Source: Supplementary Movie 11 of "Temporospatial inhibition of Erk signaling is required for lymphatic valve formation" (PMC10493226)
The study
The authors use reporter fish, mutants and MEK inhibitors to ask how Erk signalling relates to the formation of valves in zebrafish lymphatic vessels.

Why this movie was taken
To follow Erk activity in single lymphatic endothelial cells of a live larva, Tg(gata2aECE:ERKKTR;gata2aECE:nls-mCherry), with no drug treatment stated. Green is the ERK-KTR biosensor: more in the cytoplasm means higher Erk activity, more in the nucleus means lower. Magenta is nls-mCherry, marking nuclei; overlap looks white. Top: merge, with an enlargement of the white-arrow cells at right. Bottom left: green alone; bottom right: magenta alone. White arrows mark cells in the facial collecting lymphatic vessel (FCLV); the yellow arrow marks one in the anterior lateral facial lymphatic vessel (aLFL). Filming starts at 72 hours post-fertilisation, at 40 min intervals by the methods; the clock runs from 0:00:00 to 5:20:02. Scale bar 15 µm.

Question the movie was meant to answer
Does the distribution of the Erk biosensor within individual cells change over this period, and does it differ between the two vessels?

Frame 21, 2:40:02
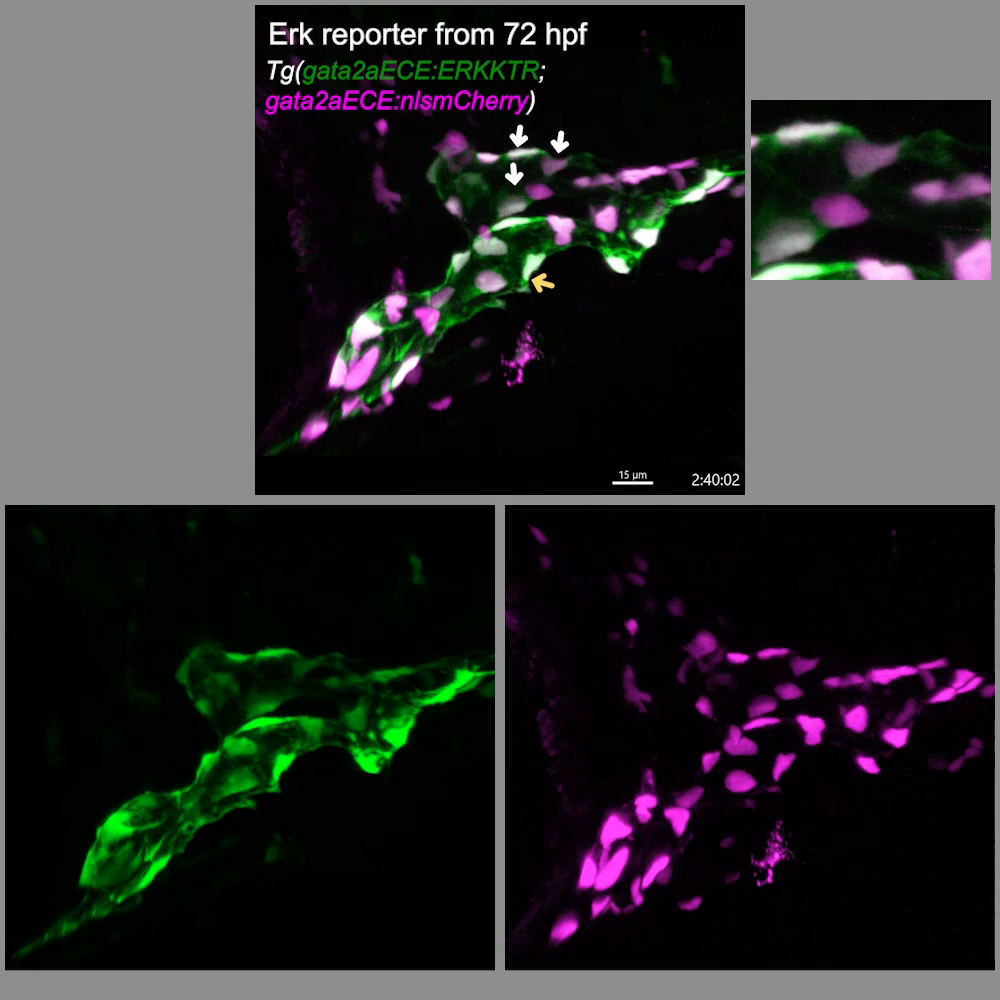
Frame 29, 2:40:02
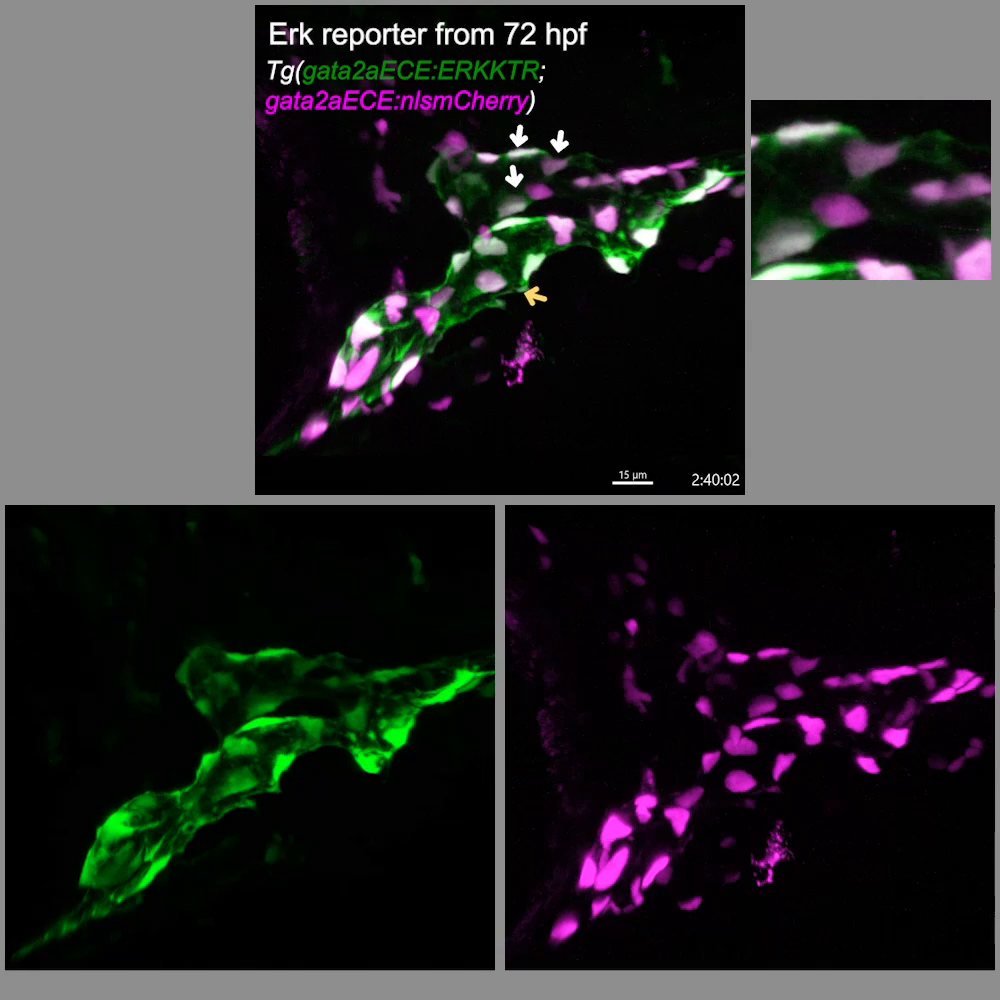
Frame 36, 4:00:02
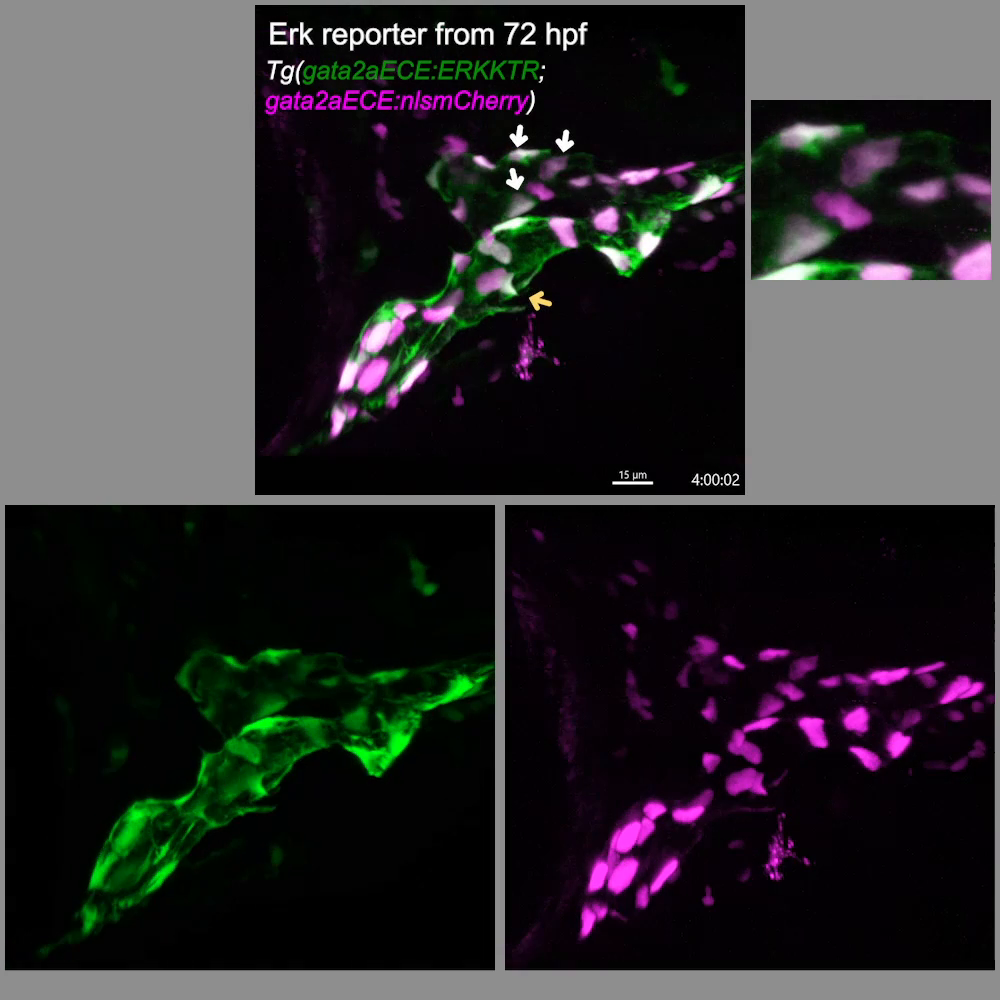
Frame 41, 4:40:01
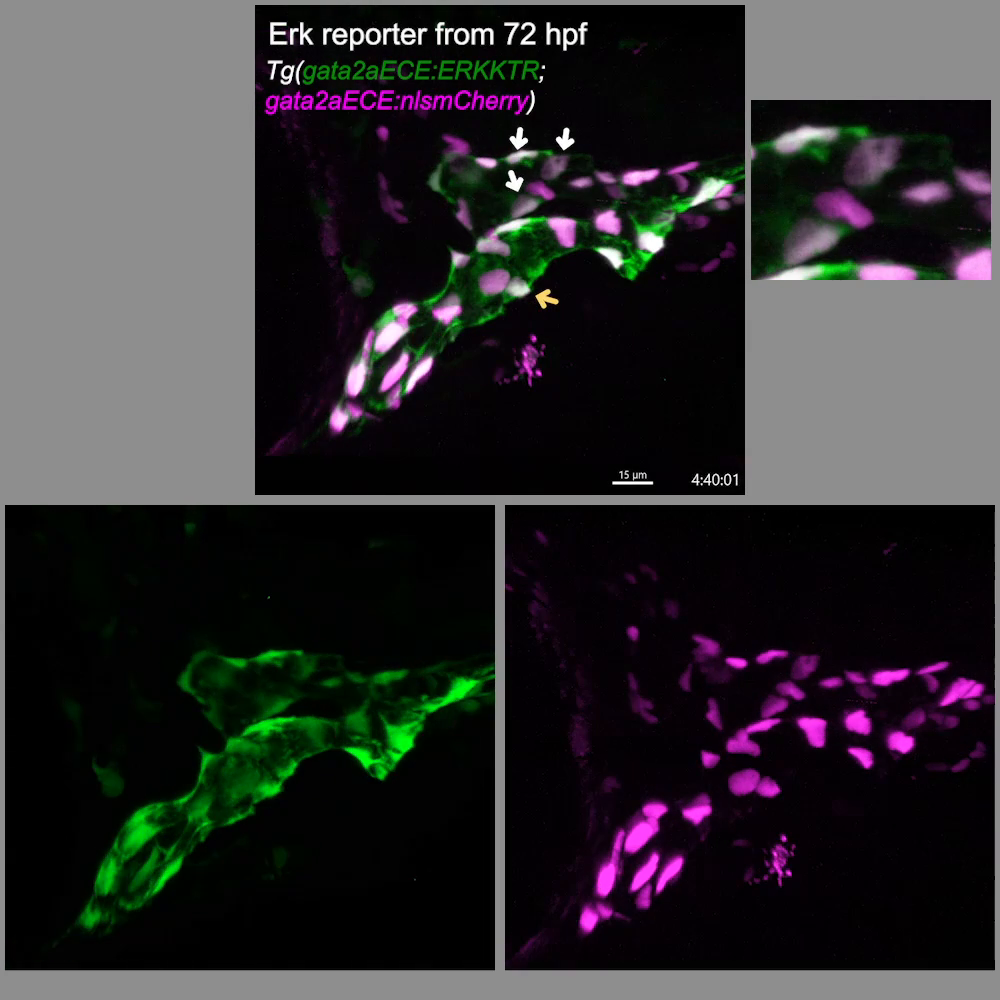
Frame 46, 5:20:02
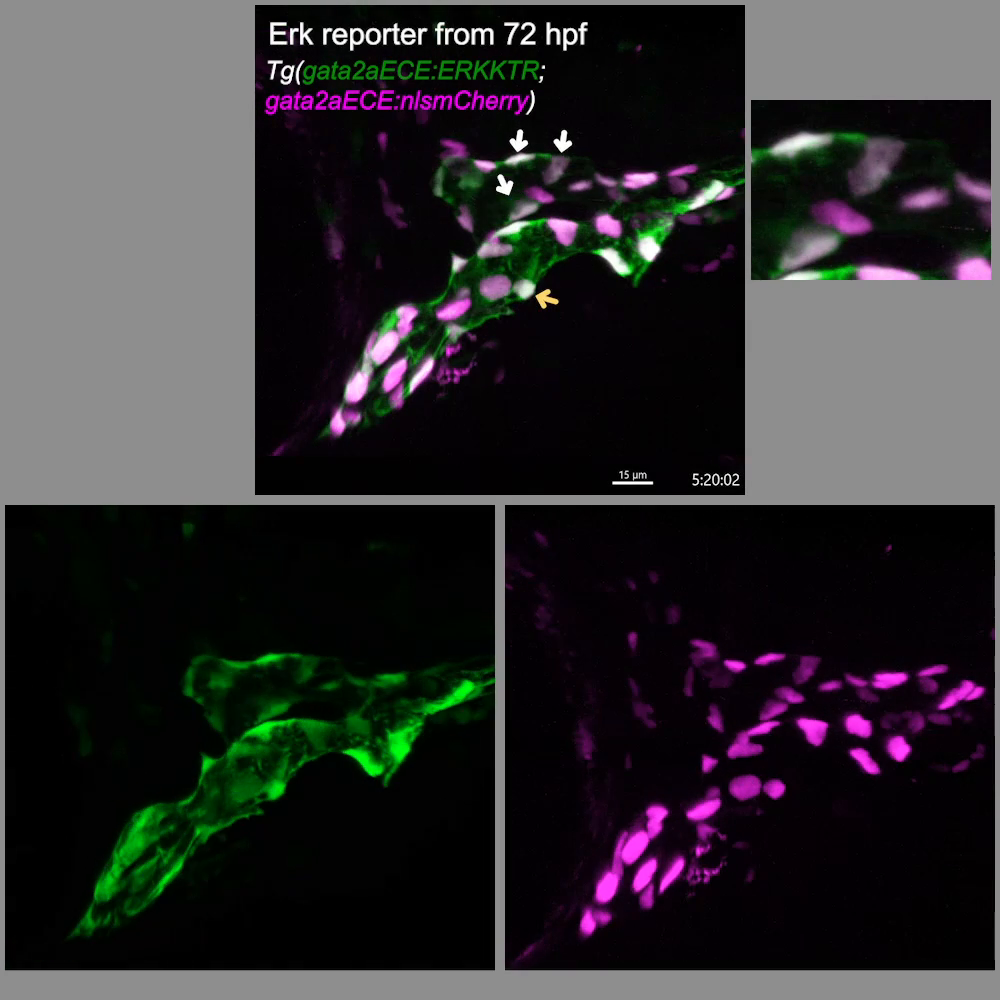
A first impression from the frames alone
Marked FCLV nuclei turn away from the vessel axis hours after their KTR gain, while the unmarked neighbour keeps its orientation. Seen: at 0:00 the second marked nucleus is a broad body lying along the upper wall. By 2:40 it has a tail, by 3:20-4:00 it is tilted, and by 5:20 it is narrow and steep to the wall. The third becomes a tilted triangle over the same period. The mCherry-dominated neighbour stays a lengthwise oval, and the first two marked cells move slightly apart. Known: in other lymphatic vessels, valve-forming endothelial cells reorient across the vessel axis before leaflets form. Inference: the low-Erk FCLV cells may be starting valve-type reorientation, with the KTR change (by 0:40) coming 2-3 hours before the shape change. The notes record the shapes but not this order or the contrast with the neighbour.

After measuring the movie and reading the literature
One lymph vessel nucleus turns steeply; neighbour turns too
In one zebrafish larva, one of five followed nuclei in a facial lymphatic vessel ended up steeply tilted after its Erk reporter ratio changed, but a neighbour whose ratio changed less also lengthened and turned, so the movie does not tie turning to Erk.

The first reader proposed that facial collecting lymphatic cells that lose Erk activity later turn across the vessel, while an unmarked neighbour does not. The contrast did not survive measurement, and the tests that could establish the rest (3D angles over time, more larvae, cell fate, MEK perturbation) cannot be run on these movies.

There is one larva and nine real time points. Of five nuclei followed, one ended steep: the second marked cell. It began roundish, lay near 13 degrees at 2:40 and reached 60 degrees at 5:20, with a similar change in the separate magenta panel. Because its start is poorly defined, the net change from 0:00 is only 14 to 24 degrees. The field rotated 1.9 degrees after 2:40, so drift is not the cause. In Movie 10, apparently the same larva forty minutes later, the nucleus stays at 49 to 70 degrees in ten of eleven views. The end pose is therefore solid; the start has one view only.

The neighbour does not keep its orientation. It elongates from 1.4 to 2.1 and turns about 24 degrees the other way in the same hours. The third marked cell moves only 9 degrees after 2:40 and is overlapped early; the first stays along the wall; a fifth nucleus shows no net turn. Turning after 2:40 thus occurred in two of five nuclei and did not sort with the reporter.

On order, the second cell's ratio rose from 0.52 to 0.70 before its turn, but in a single step with a field shift and falling mCherry, and a second rise accompanied the turn. The other two marked cells made the same early step without a comparable later turn. The neighbour's nuclear green rose 46%, more than the second cell's 27%, although its ratio to mCherry rose less.

A review already states that valve cells in this vessel become cuboidal and reorient perpendicular to its axis at about this age. A valve explanation is plausible and not new in kind. Prox1a-high nuclei at 77 hpf look mostly lengthwise in Fig. 2b and Movie 12 but steeper in Fig. 7i, so the fixed images do not decide it.

The source paper reports the Erk change; I found no account of turning. Supplementary Fig. 3, which shows this experiment, could not be opened. I favour local rearrangement of two nuclei, with one possibly starting valve reorientation; cause and fate are untested.

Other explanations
1. Field or whole-vessel rotation: for, an 8 px shift at the first step; against, rotation only 1.9 deg after 2:40. In-plane rotation as sole cause: about 3%.
2. Projection change or overlap: for, single view over time, c3 overlapped and clipped, c2's start roundish; against, c2 and nb end poses hold across Movie 10 views. About 15% for c2, about 40% for c3.
3. Only Erk-falling cells reorient: for, c2 turns most and gained ratio; against, nb turns, c1 and c3 turn little after 2:40, and nb's nuclear green rose too. About 5% in the strict form.
4. Crowding or sliding of adjacent nuclei: for, c2-nb distance falls from 33 to 28 px and both reshape between 2:40 and 4:00; against, n0 shows no net turn, so it is not vessel-wide. Part of the 55%.
5. Division or death: none seen in c2 or nb. Unlikely.

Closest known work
Nearest, opened: PMC9299638, a review. In the zebrafish facial vessel, at 3 to 4 dpf presumptive valve cells express gata2a:gfp; valve cells then become cuboidal and reorient dorso-ventrally, perpendicular to the vessel axis, forming a ring-like constriction. Same: vessel, approximate stage, behaviour. Left as new: only the timing of one nucleus's turn against its Erk reporter, in one larva.
PMC10493226 (source, opened): Erk falls in FCLV cells before valve formation; no orientation found in what I read.
Abstract only: PMC8492339 (venous valve cells reorient perpendicular to flow, EPHB4), PMC8175085 (live endothelial Erk KTR in zebrafish vessel regeneration), PMC10915029 (stages of lymphatic valve development). The primary report cited by the review (Shin et al., 2019) was not found in the search or read.

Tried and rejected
First segmentation script failed to run; the second had misplaced seeds and merged nuclei, and was redone with corrected seeds and watershed. r4 fits switched nuclei and were not used. Automatic linking kept five tracks through all nine time points: n0, c2, nb and two others too round or merged for a reliable axis (ranges 105 and 75 deg), so no FCLV versus aLFL statistic is given. c1 and c3 fits in Movie 10 often merged and were not used. Supplementary Fig. 3 would not open. Prox1a nuclear orientations were judged by eye, not measured.

